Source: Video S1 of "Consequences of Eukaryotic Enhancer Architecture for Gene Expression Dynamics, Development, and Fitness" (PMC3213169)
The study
The authors ask whether DNA flanking a minimal enhancer of the Drosophila even-skipped (eve) gene matters, by comparing flies carrying whole-locus eve transgenes that differ only in that enhancer, from live expression to adult survival.

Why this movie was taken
It shows the live reporter in an embryo with the unaltered (WT) enhancer, during cleavage cycle 14 at the blastoderm stage. Top: His2Av-RFP, marking nuclei. Middle: Eve-YFP, the Eve protein fused to a fast-maturing YFP. Both are confocal images at the midsagittal plane; anterior is left, dorsal up. The vitelline membrane and yolk are autofluorescent. Bottom: mean Eve-YFP fluorescence per nucleus on the ventral side (yellow circles) with a smoothing spline (white line); x-axis, anteroposterior position in % egg length (0 is anterior); y-axis, normalized fluorescence. Images are 3 min apart; the printed clock runs from 3 to 51 min after completion of the thirteenth nuclear division. No scale bar is given.

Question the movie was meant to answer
How does the level and distribution of Eve-YFP along the anteroposterior axis change over time in a single living embryo?

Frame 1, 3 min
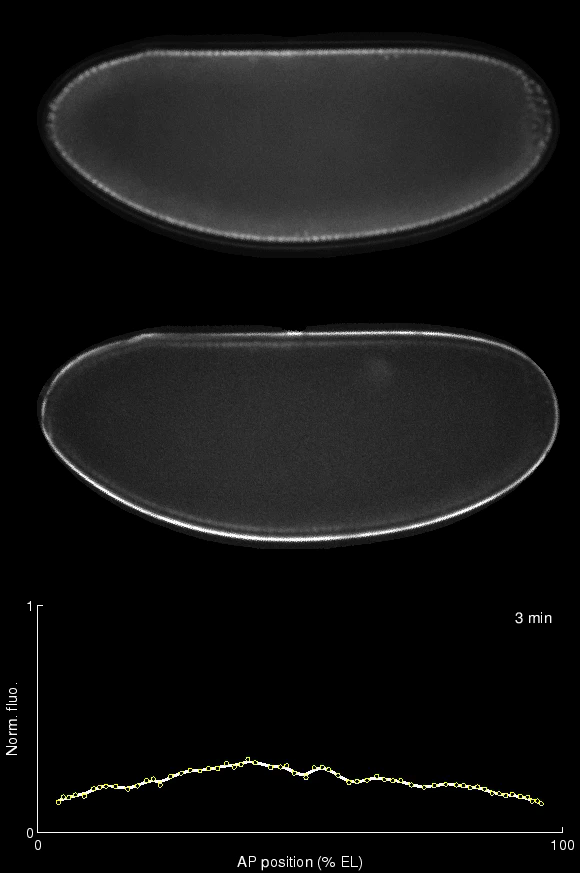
The embryo is a syncytial blastoderm: one shared cytoplasm whose nuclei, marked by His2Av-RFP, line the cortex in a single layer around the yolk, with the irregular cluster at the posterior end probably the pole cells, the germline precursors. During cycle 14, membranes normally grow inward between these nuclei to make cells. Without those barriers, transcription factors can diffuse locally, and maternal gradients such as Bicoid, together with gap proteins such as Hunchback, Giant and Krüppel, tell each nucleus where it lies. Separate eve enhancers read these combinations, so that the pair-rule gene comes to be expressed in seven stripes that help set up segments. Eve is itself a nuclear transcription factor, so Eve-YFP in nuclei reports accumulated protein, which lags transcription and depends on decay too. This wild-type-enhancer embryo gives the reference dynamics against which altered enhancers can be judged.

Three minutes after the thirteenth division, the embryo has no stripes yet. Nuclear signal forms a low, broad hump, about 0.3 near 40% egg length and falling to about 0.13 at the poles, with only a shallow dip near mid-embryo. This probably reflects early, weakly patterned Eve over an autofluorescent background; the bright rim is vitelline membrane, not Eve.

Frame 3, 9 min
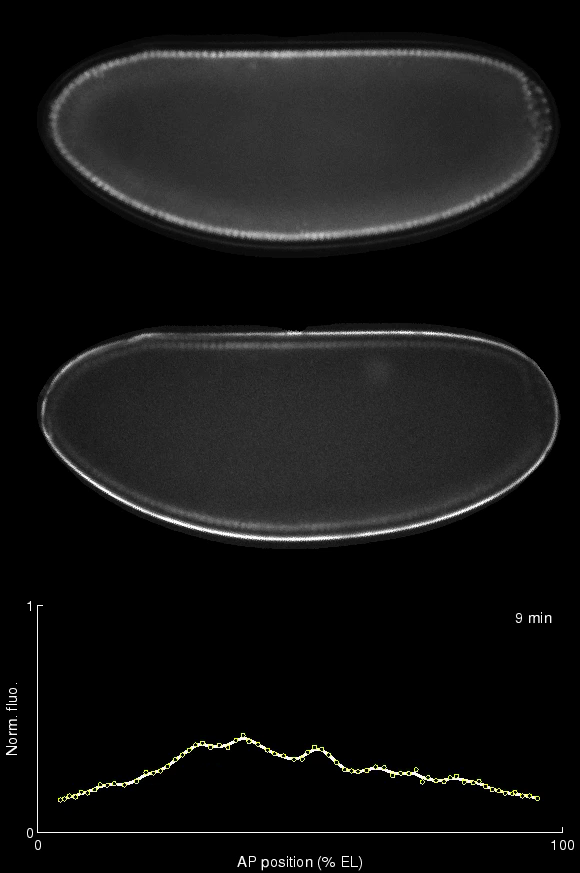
Nuclei in the anterior and middle of the embryo are now accumulating Eve faster than they lose it, while those at the poles barely change. Eve-YFP near 39% egg length has risen from about 0.3 to 0.42, against roughly 0.13 to 0.15 at the ends. A rise this localized argues for regional eve expression rather than a uniform increase in background.

The broad domain is also starting to subdivide: a shoulder emerges near 31%, and the local peak near 53% stands out more clearly by 9 min. These may foreshadow stripes, but troughs remain shallow and stripe identities are uncertain. Because the trough near 49% rises too, the relief so far comes from unequal accumulation, probably as gap proteins begin to restrict transcription, not from Eve being cleared between peaks.

Meanwhile the His2Av-marked layer thickens, consistent with nuclei swelling and beginning to elongate after mitosis.

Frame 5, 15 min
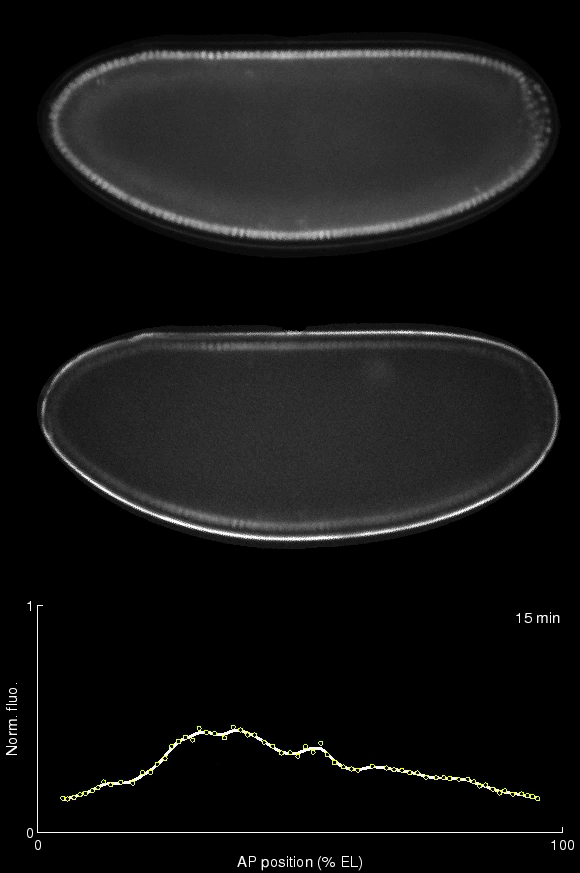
The embryo is building a sharper anterior limit to Eve rather than separating stripes. Nuclei around 25-31% egg length gain the most Eve-YFP, about 0.05 to 0.07, while those near 18% barely change, so the edge between them steepens. At the 39% peak the gain is smaller, from about 0.42 to 0.46, slower than before. The former shoulder near 31% now almost matches that peak, leaving a plateau. Neighbouring nuclei are probably receiving different activator and repressor inputs, with continued synthesis on one side and little on the other.

Farther back, synthesis and loss seem nearly balanced: the 53% peak stays near 0.37 and the posterior half is flat at 0.2 to 0.3. The trough at 49-50% fills slightly, so the central peak has become less distinct, and my earlier hint of progressive subdivision was premature. Protein left from early broad expression, and diffusion, may mask stripe-specific transcription that this reporter cannot yet show.

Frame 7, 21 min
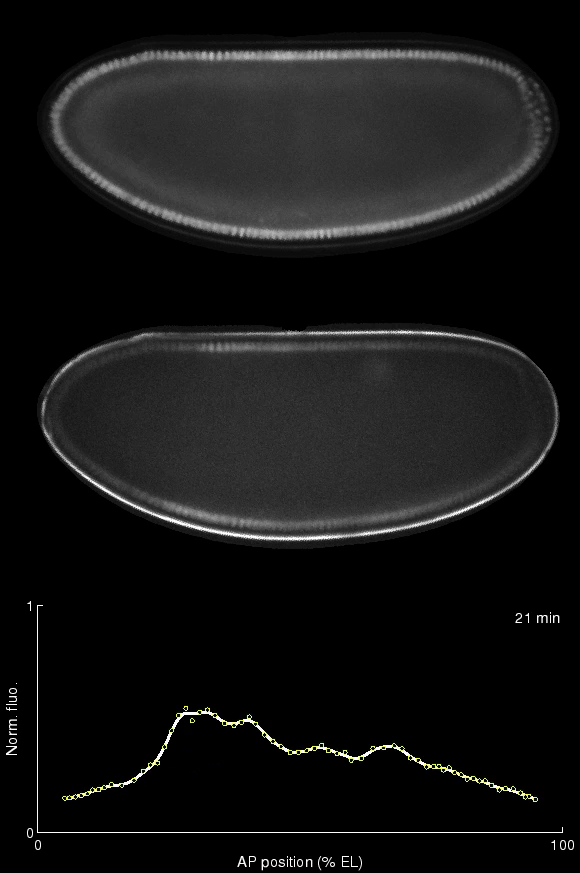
The embryo is switching on a new zone of net Eve accumulation in its posterior half while strengthening the anterior one. Nuclei near 67% egg length climb steadily from about 0.28 to 0.38, so the flat posterior profile of the last note gives way to a distinct peak. A posterior stripe enhancer is probably becoming active there, although its stripe identity cannot be assigned yet.

At the front, Eve near 28% rises by about 0.1 while nuclei near 18% stay at roughly 0.2, so the anterior limit sharpens further. This fits strong stripe 1 synthesis beside a region with little net accumulation. A small dip near 37% begins to set off the 40% peak, where stripe 2 would be expected.

That dip, and the trough at 60%, both gain Eve. Relief therefore still comes from uneven production rather than net clearance, while the 53% peak holds near 0.37, with gain and loss roughly balanced.

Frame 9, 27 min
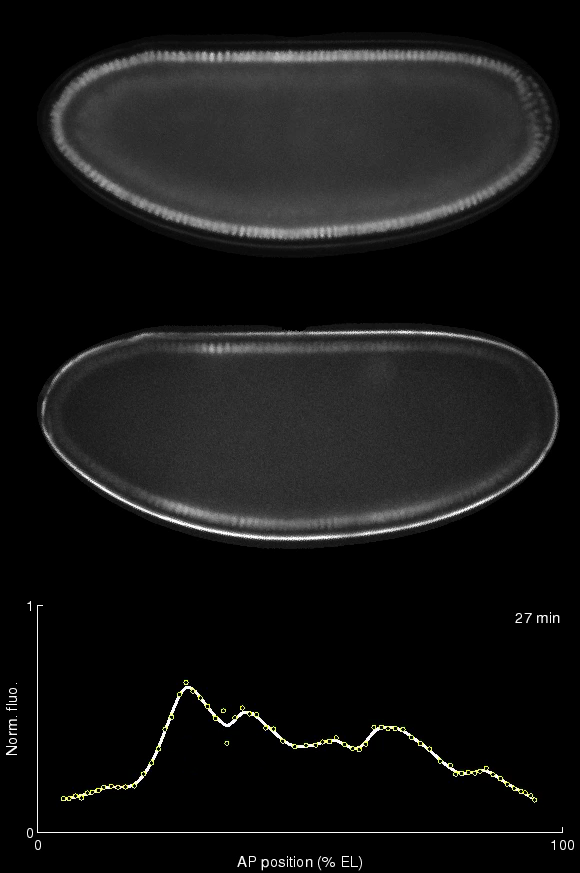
The embryo is resolving its anterior plateau into separate Eve domains. Nuclei near 28% egg length keep accumulating Eve-YFP, from about 0.53 to 0.64, as expected for stripe 1, and those near 40%, probably stripe 2, gain only slightly, to about 0.53. Between them, near 36%, Eve holds at about 0.47. This is the first interstripe to stop gaining, so synthesis there has probably dropped until it only balances decay. In other work Giant represses the stripe 2 enhancer on its anterior side, a plausible cause here. Clearance is not yet shown, as the dip rests partly on two discordant nuclei.

The posterior domain rises to about 0.46, mostly in the first three minutes, then broadens across 65-69%, so it may contain more than one future stripe. A new bump appears near 85%, rising from about 0.22 to 0.28 while nuclei near 81% stay level; this is probably the start of stripe 7. Mid-embryo troughs still fill slightly, so central stripes lag behind.

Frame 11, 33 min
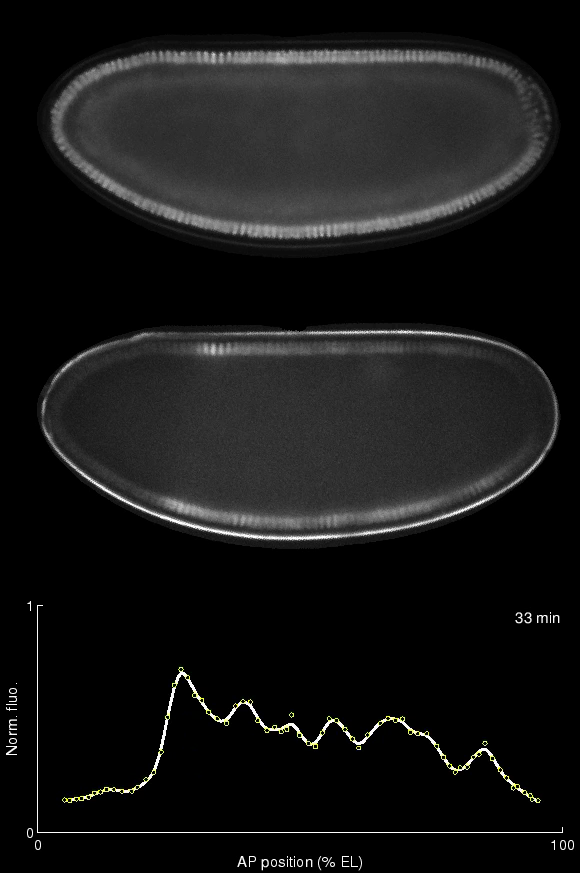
The embryo now resolves its Eve pattern into seven domains, at roughly 27, 39, 48, 56, 67, 74 and 85% egg length, though the third is weak and the sixth only a shoulder behind the fifth. Separate enhancers are probably now setting local synthesis. Nuclei near 48% rise from about 0.39 to 0.48 and those near 85% from 0.27 to 0.37. That fits stripes 3 and 7, which other work shows share one enhancer (PMC7864633), although one high nucleus adds to the stripe 3 bump.

Nuclei near 56% gain about as much, 0.09, so similar timing alone does not single out that shared enhancer. Those near 44 and 52% stay level, suggesting their synthesis now merely balances decay. Most interstripes are still held rather than cleared; only the anterior flank of stripe 1, near 22%, drops slightly, perhaps the first net loss, as its peak reaches 0.70.

The early central peak near 53% has become the gap between stripes 3 and 4, while stripe 3 rises inside the former trough near 48-50%. The early relief in mid-embryo therefore did not mark the final stripes; nuclei on either side of it have since gained more Eve.

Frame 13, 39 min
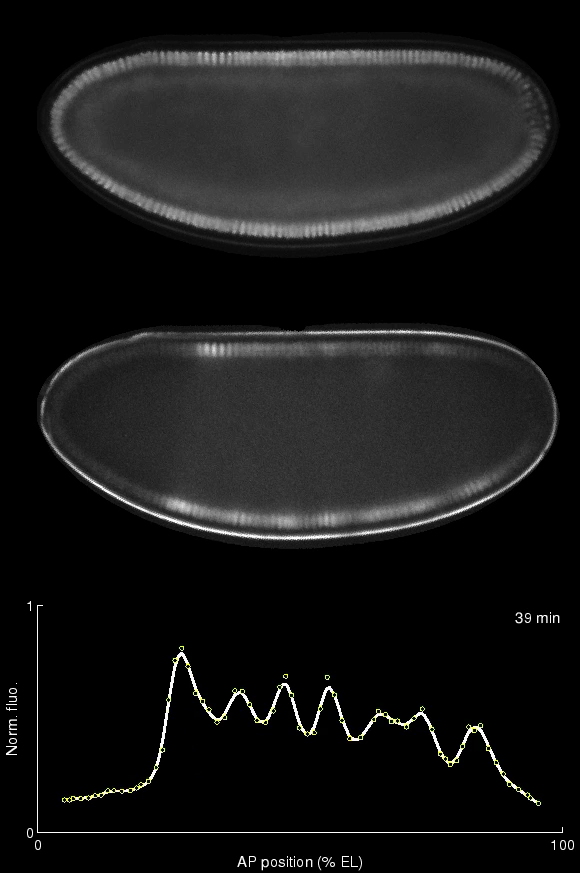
The embryo is now boosting Eve synthesis within the stripes faster than in the gaps, giving seven distinct peaks. Nuclei in stripe 3 rise from about 0.48 to 0.65 and those in stripe 4 from 0.50 to 0.64, mostly in the last three minutes. Stripe 7 rises over the same minutes but by only about 0.08, half as much, so the enhancer that other work assigns to both stripes 3 and 7 does not give them equal gains here. Stripe 6 emerges from its shoulder, climbing from 0.43 to 0.52, while nuclei near 69% gain nothing and become the gap behind stripe 5.

Other interstripes still hold or fill slightly (near 51%, 0.39 to 0.44), so refinement comes from focused production, not net clearance. The possible loss I noted in front of stripe 1 has not clearly continued.

Stripes 3 to 7 now lie 1-2% farther forward, stripe 7 moving from about 85 to 83.5%. Nuclei themselves carry part of this: His2Av-marked nuclei around stripe 7 advance by about 0.8% of egg length, roughly half of that stripe's shift, but those around stripe 5 advance only 0.6% while the stripe moves 2%, and those around stripe 3 hardly move. The remainder must come from changing Eve levels among nuclei. Other work likewise finds both nuclear movement and shifting expression in cycle 14 (PMC1794437), the latter attributed to gap domains moving anteriorly.

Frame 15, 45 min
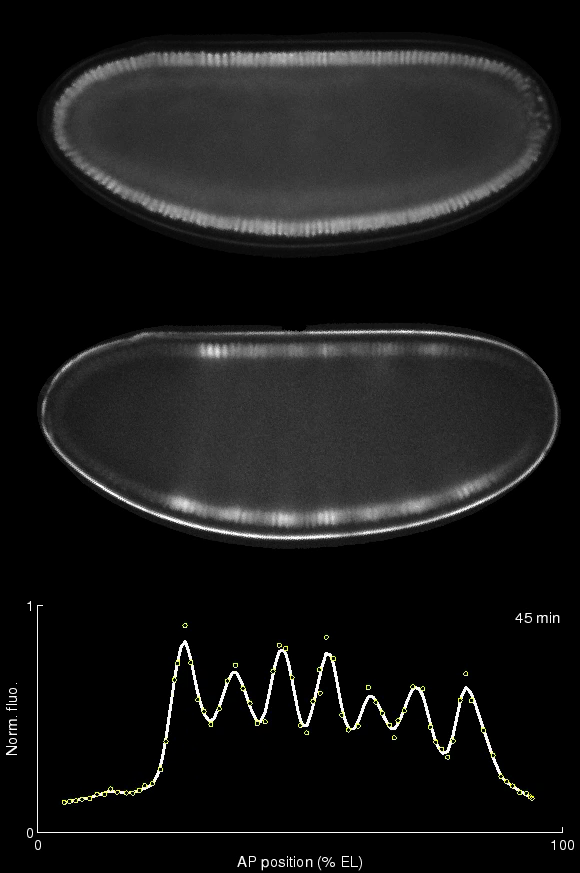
The embryo is still concentrating Eve synthesis within all seven stripes, deepening the pattern without emptying the gaps. Stripe 7 gains most Eve-YFP, about 0.18, reaching 0.64, and stripes 3 and 4 gain about 0.15 each, to roughly 0.80. Stripe 4 is driven by a different enhancer from stripes 3 and 7 in other work (PMC7864633), so the shared rise points to a general late boost rather than to one enhancer. Stripe 1 gains only about 0.05, so the late central stripes have nearly caught up. In other work, stripe-specific enhancers are joined late in cycle 14 by an autoregulatory element through which Eve sustains its own expression; that may contribute here, but total protein cannot separate the inputs.

Interstripe nuclei near 33 and 42% egg length stay level at about 0.49, indicating continued balance between gain and loss, while the gaps behind stripes 3, 4 and 6 still fill by 0.03 to 0.05. The dip behind stripe 5 falls only marginally, too little to establish clearance.

Stripe 7 moves farther forward, from about 83.5 to 81.5%, because Eve rises on its anterior side while its posterior flank holds. His2Av-marked nuclei there advance only about 0.4%, so most of this step is changing net synthesis across nuclei. Stripe 1 drifts back by about 0.6% instead, no more than its nuclei do as they move toward mid-embryo.

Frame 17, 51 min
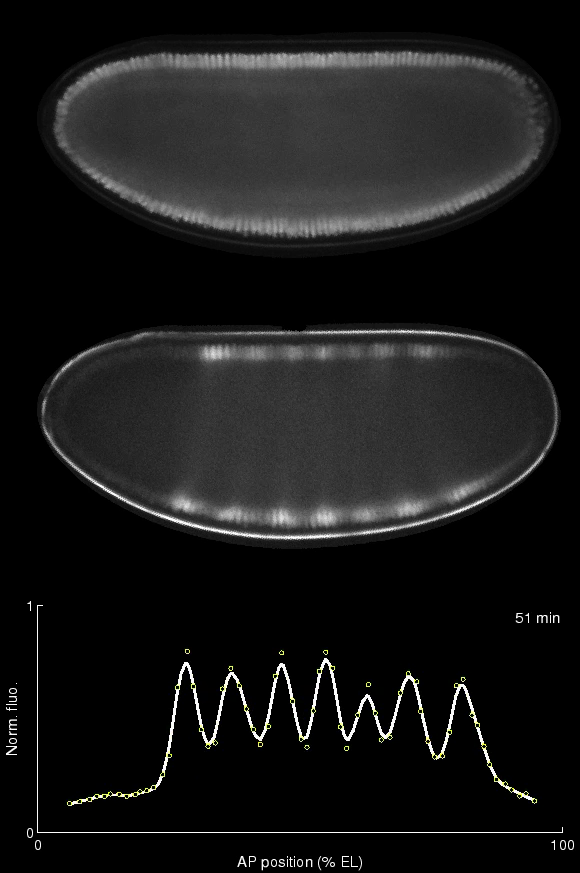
The embryo has begun clearing Eve between stripes, so refinement no longer depends on focused production alone. Over two steps, interstripe nuclei near 33% egg length fall from about 0.49 to 0.39, those near 42% by about 0.08, and those near 51 and 59% by about 0.05, the last two mainly in the final step. Decay there now outpaces synthesis, a phase not established before. The cause is not visible: gap repressors still act on the stripe enhancers at this stage in other work, Runt and Odd repress the late eve element (PMC5633203), and advancing cell membranes may limit resupply by diffusion.

Stripe 6 still gains, from about 0.64 to 0.69, stripes 2, 5 and 7 hold, and stripe 1 drops from 0.84 to 0.74. Stripes 3 and 4 rise, then fall back. On the dorsal side several gaps also lose Eve, yet stripes 1, 3 and 4 do not dim, so gap clearance looks general, whereas the ventral stripe losses may be local and could include a focus change or tissue movement.

The initial broad hump has become seven distinct, more nearly equal stripes: the reference for altered enhancers. Stripes 6 and 7 still edge forward, by about 1%, now probably mostly with their nuclei.

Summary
The blastoderm embryo reads maternal and gap-protein cues through separate eve enhancers, and Eve-YFP in each nucleus reports the running balance of synthesis and decay. At 3 min Eve forms a low, broad hump that includes background. By 15 min anterior and central nuclei have gained Eve, while the poles stay near 0.15. Stripe 1 leads, its anterior edge steepening to a peak near 0.64 at 27 min, while a posterior zone switches on near 67% egg length from about 21 min. Seven domains are distinguishable by 33 min and distinct by 39 min, mainly because stripe nuclei gain Eve while gaps hold or fill slightly. By 51 min several gaps have lost Eve, ventral stripe 1 has declined, and the stripes are more equal. Repression by gap and pair-rule proteins, late autoregulation and limited diffusion between forming cells are likely causes from other work, not seen here. Meanwhile the His2Av-marked nuclear layer deepens about 2.5-fold and sinks away from the shell, as expected during cellularization, and its nuclei drift from both ends toward mid-embryo.

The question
Eve rises unevenly: a broad hump peaking near 0.3 at 40% egg length (3 min) becomes an anterior plateau near 0.45 (15 min), then a dominant stripe 1 with a broad posterior domain (27 min), seven unequal stripes of about 0.46 to 0.79 (39 min), and seven of about 0.60 to 0.76 (51 min). The poles hardly change. Positive production bias makes most of the relief; apart from a small drop ahead of stripe 1 around 27-33 min, net loss comes late, clearest between stripes 1 and 2.

The movie answers this clearly for ventral nuclear protein in this embryo. It answers only partly for mechanism: total protein cannot separate transcription, decay and diffusion, and one embryo shows no variability.

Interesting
First, the stripes shift forward relative to their own nuclei. Between 33 and 51 min stripes 5 and 7 each move forward about 4% of egg length, stripes 2 to 4 about 2%, while stripe 1 moves back about 1%. His2Av-marked nuclei move about 2% forward near stripe 7 and 1-1.5% near stripe 5, hardly at all in mid-embryo, and about 1.4% backward near stripe 1. Nuclear movement can thus explain about half of stripe 7's shift and all of stripe 1's, but little of stripe 3's; changing Eve levels among nuclei must supply the rest. Other work finds both processes, reinforcing each other posteriorly and opposing anteriorly (PMC1794437), with transcription dominating the shift (PMC7864633). I am confident of the mixture, less of the exact shares at the last time points; tracking the same nuclei with eve MS2 would settle them.

Second, the stripes seem closer together dorsally. At 51 min stripes 1 and 7 lie near 33 and 74% dorsally, against 28 and 81% ventrally. Embryo curvature or dorsoventral input could bend the stripes. I am moderately sure; light-sheet imaging of wild-type and dorsalized embryos would test it.

Third, gaps clear unequally: the gap behind stripe 1 falls from about 0.49 to 0.39 between 39 and 51 min, but the gap behind stripe 6 ends near 0.33, not below its earlier 0.30. Repression timing may differ, though stripe movement could confound this. I am tentative; MS2 imaging plus Eve-YFP decay measurements would help.

